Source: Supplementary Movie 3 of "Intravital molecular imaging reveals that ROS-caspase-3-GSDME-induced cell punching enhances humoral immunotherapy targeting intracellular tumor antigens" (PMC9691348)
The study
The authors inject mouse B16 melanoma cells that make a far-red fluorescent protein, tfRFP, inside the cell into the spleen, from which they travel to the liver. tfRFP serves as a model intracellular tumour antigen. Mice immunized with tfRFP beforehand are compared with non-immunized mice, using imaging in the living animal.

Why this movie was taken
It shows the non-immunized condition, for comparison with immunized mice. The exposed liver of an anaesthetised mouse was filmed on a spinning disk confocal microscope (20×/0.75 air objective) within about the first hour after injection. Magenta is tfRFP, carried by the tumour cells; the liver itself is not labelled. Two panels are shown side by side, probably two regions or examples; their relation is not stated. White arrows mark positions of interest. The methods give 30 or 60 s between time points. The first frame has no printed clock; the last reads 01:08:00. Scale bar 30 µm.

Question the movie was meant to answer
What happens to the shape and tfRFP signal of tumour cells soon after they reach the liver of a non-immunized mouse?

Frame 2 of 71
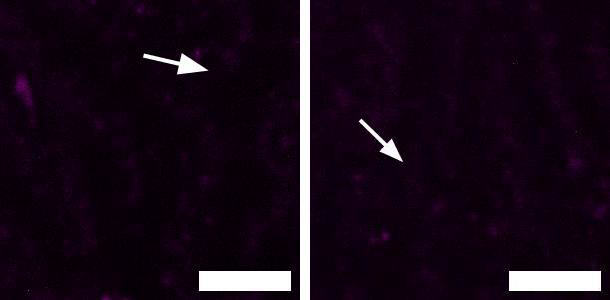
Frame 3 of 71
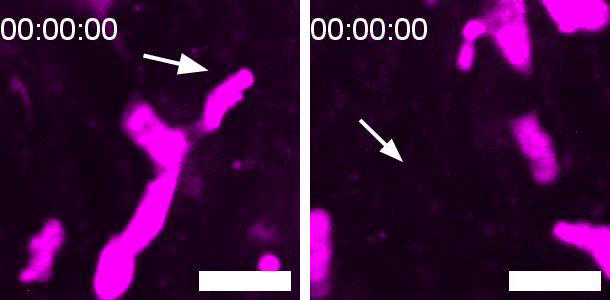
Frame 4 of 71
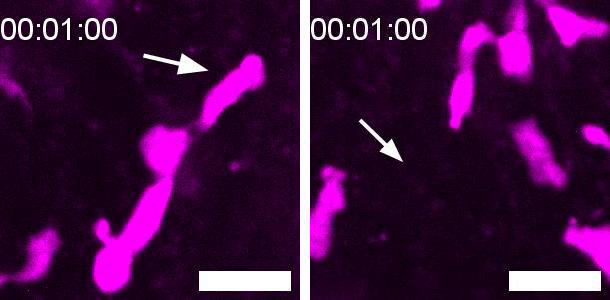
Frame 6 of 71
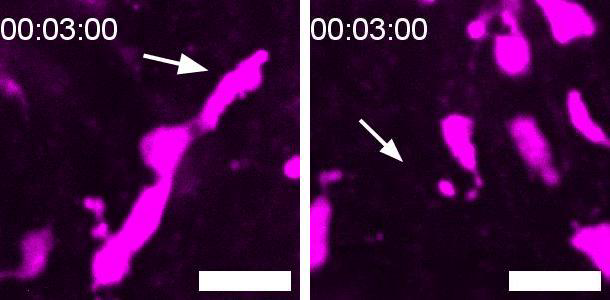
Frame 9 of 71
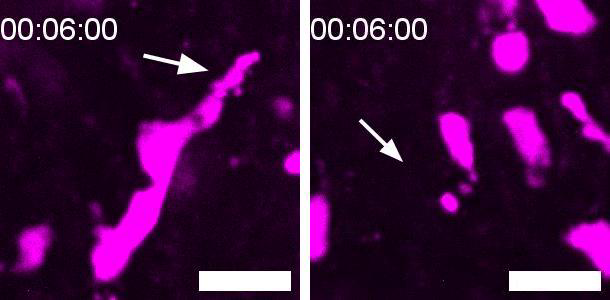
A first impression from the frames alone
The cord that later fragments may be a large extrusion of the upper cell, not a separate tumour cell. Seen: at 0-1 min an inverted-U arch of tfRFP at the top border runs between the upper cell and the cord, with little or no dark gap. By 2 min the cord is separate and has moved down its own channel, leaving a neck and small beads above the upper cell. The cord then becomes the wedge and string. By about 12 min its segments are only about 4-6 µm wide, narrow for a part holding an undeformed melanoma nucleus, whereas the upper cell stays about 11-13 µm across. Inference: blood pressure may have pulled a long arm of cytoplasm round a sinusoid corner and torn it off, so the string and both travelling fragments could be a nucleus-free cytoplast and its pieces. The notes treat the cord as its own cell. If this is right, one arrested cell gave off a large antigen package within 2 min and its body stayed bright.

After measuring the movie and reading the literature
Melanoma strand parts from neighbour; origin cannot be told
In one event, a strand of melanoma fluorescence parts from a neighbouring cell of about the same size within two minutes, and the film cannot show whether it was a second cell or a torn-off arm without a nucleus, though a second cell is somewhat more likely.

The question is whether a bright cord is a separate melanoma cell or an arm torn from its neighbour. The tests that would decide it, a nuclear label, unclipped data and the view above the top border, are not available, and this is one event.

The arch is real. At 0 and 1 min cord and upper cell form one connected shape; by 2 min they are apart. The join is dimmer than either body, 0.68 then 0.59 of the clipped peak. Much of the bright area is saturated, so a gap of about a micron could hide.

Does brightness between bodies show they are one cell? Not reliably. Of three pairs of separate bodies, one, two fragments at frames 40-41, became as continuous as the arch, and two kept a darker gap.

Size favours two cells. At 2 min the cord, the upper cell and a third body nearby have similar estimated volumes: 1,323, 1,300 and 1,153 µm3. The signal budget is mixed. The upper side does lose 6-22% of its signal as the cord grows, in 9 of 9 settings, which goes against my first analysis. But that matches only 9-34% of the cord's gain, and total signal in view rises, so much of the cord probably came from beyond the crop. That supply could be another cell or a hidden part of the same one.

The narrowness argument is early by half an hour: the wedge is 9-10 µm wide to 9 min and about 7 µm to 29 min, reaching 5-6 µm after about 41 min. Against my reading, its estimated volume does halve by 12 min, from thinning, loss or leaving focus.

Other movies show that joined bodies can part or leave pieces. In Movie 2 a branched mass separates within half a minute. In Movie 5 a body outlined by the authors as one cell moves most of its signal through a narrow arm, and its dim trailing part is no longer outlined by frame 27 (Fig 4C). That event supports the possibility of a one-cell origin here.

I put a second cell-sized body at 55%, a torn arm at 20%, a split large cell at 15% and overlap in depth at 10%. Vessel branching, blood force and nucleus content are inferred or untested. The paper reports about 4 µm particles and suggests shear, and figures show the other panel. Nuclei-free shedding and cluster dissociation at capillary branches are already published in vitro.

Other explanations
1) Arm of the upper cell torn off (first reader): about 20%. For: bridge, neck, beads, trail, 6-22% loss from the upper side, later thinning; 1 analogous event in Movie 5. Against: cord as large as the upper cell; most gain unmatched by visible loss. An unseen part of the same cell above the crop could supply it. 2) One large or multinucleate cell, or joined daughters, split into near-equal halves: about 15%. For: equal volumes, arch shape. Against: about 2,600 µm3 together is large for one cell (inference). 3) Overlap in depth: about 10%. For: at frame 3 the join lies in a broad dim plateau; stacks had 3 µm steps, and whether the movie is one plane or a projection is not stated in what I read. Against: 4 µm bridge at frame 4. Splice, bleaching or drift: no sign that they create the arch.

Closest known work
Nearest opened: PMC12376581 (passages): tumour cells including melanoma shed nuclei-free fragments of 1.17-11.32 µm in microfluidic capillary bifurcations, losing 3-61% of volume. Same: large pieces leaving a stressed cell. Differs: in vitro; here no nucleus test, one event, and a 37 µm cord. PMC13197843 (passages): breast cancer clusters dissociate at capillary bifurcations in vitro; matches my preferred reading, but not in liver. PMC9691348 (source, opened): about 4 µm particles. PMC4892380 (Headley 2016): tried, not available; known here only through PMC12376581, which says the shedding was observed in vivo. PMC2364062: seen in search only. Left as new: at most a single, unproven liver example of a cell-sized piece.

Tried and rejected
My earlier statement that the neighbour loses nothing: withdrawn, a cleaner split shows loss in 9 of 9 settings. Calling Movie 5 clear of such events: withdrawn after closer viewing. Bright continuity as proof of one cell: rejected, 1 of 3 separate pairs passes it. My earlier claim that the touching fragments reappear as the same two: withdrawn; they form one component in frames 41-50 and two from frame 51, identity untracked, fusion possible. Width as proof of no nucleus: rejected. The automatic path for fragment frames 37-46 misplaced its ends in most frames, so column profiles are used. The fixed upper-cell window fails after about frame 24. A check stopped on an error; volumes were rerun in a check. Volumes assume bodies round about the vertical image axis. Nuclear shadow: not attempted, clipped display.

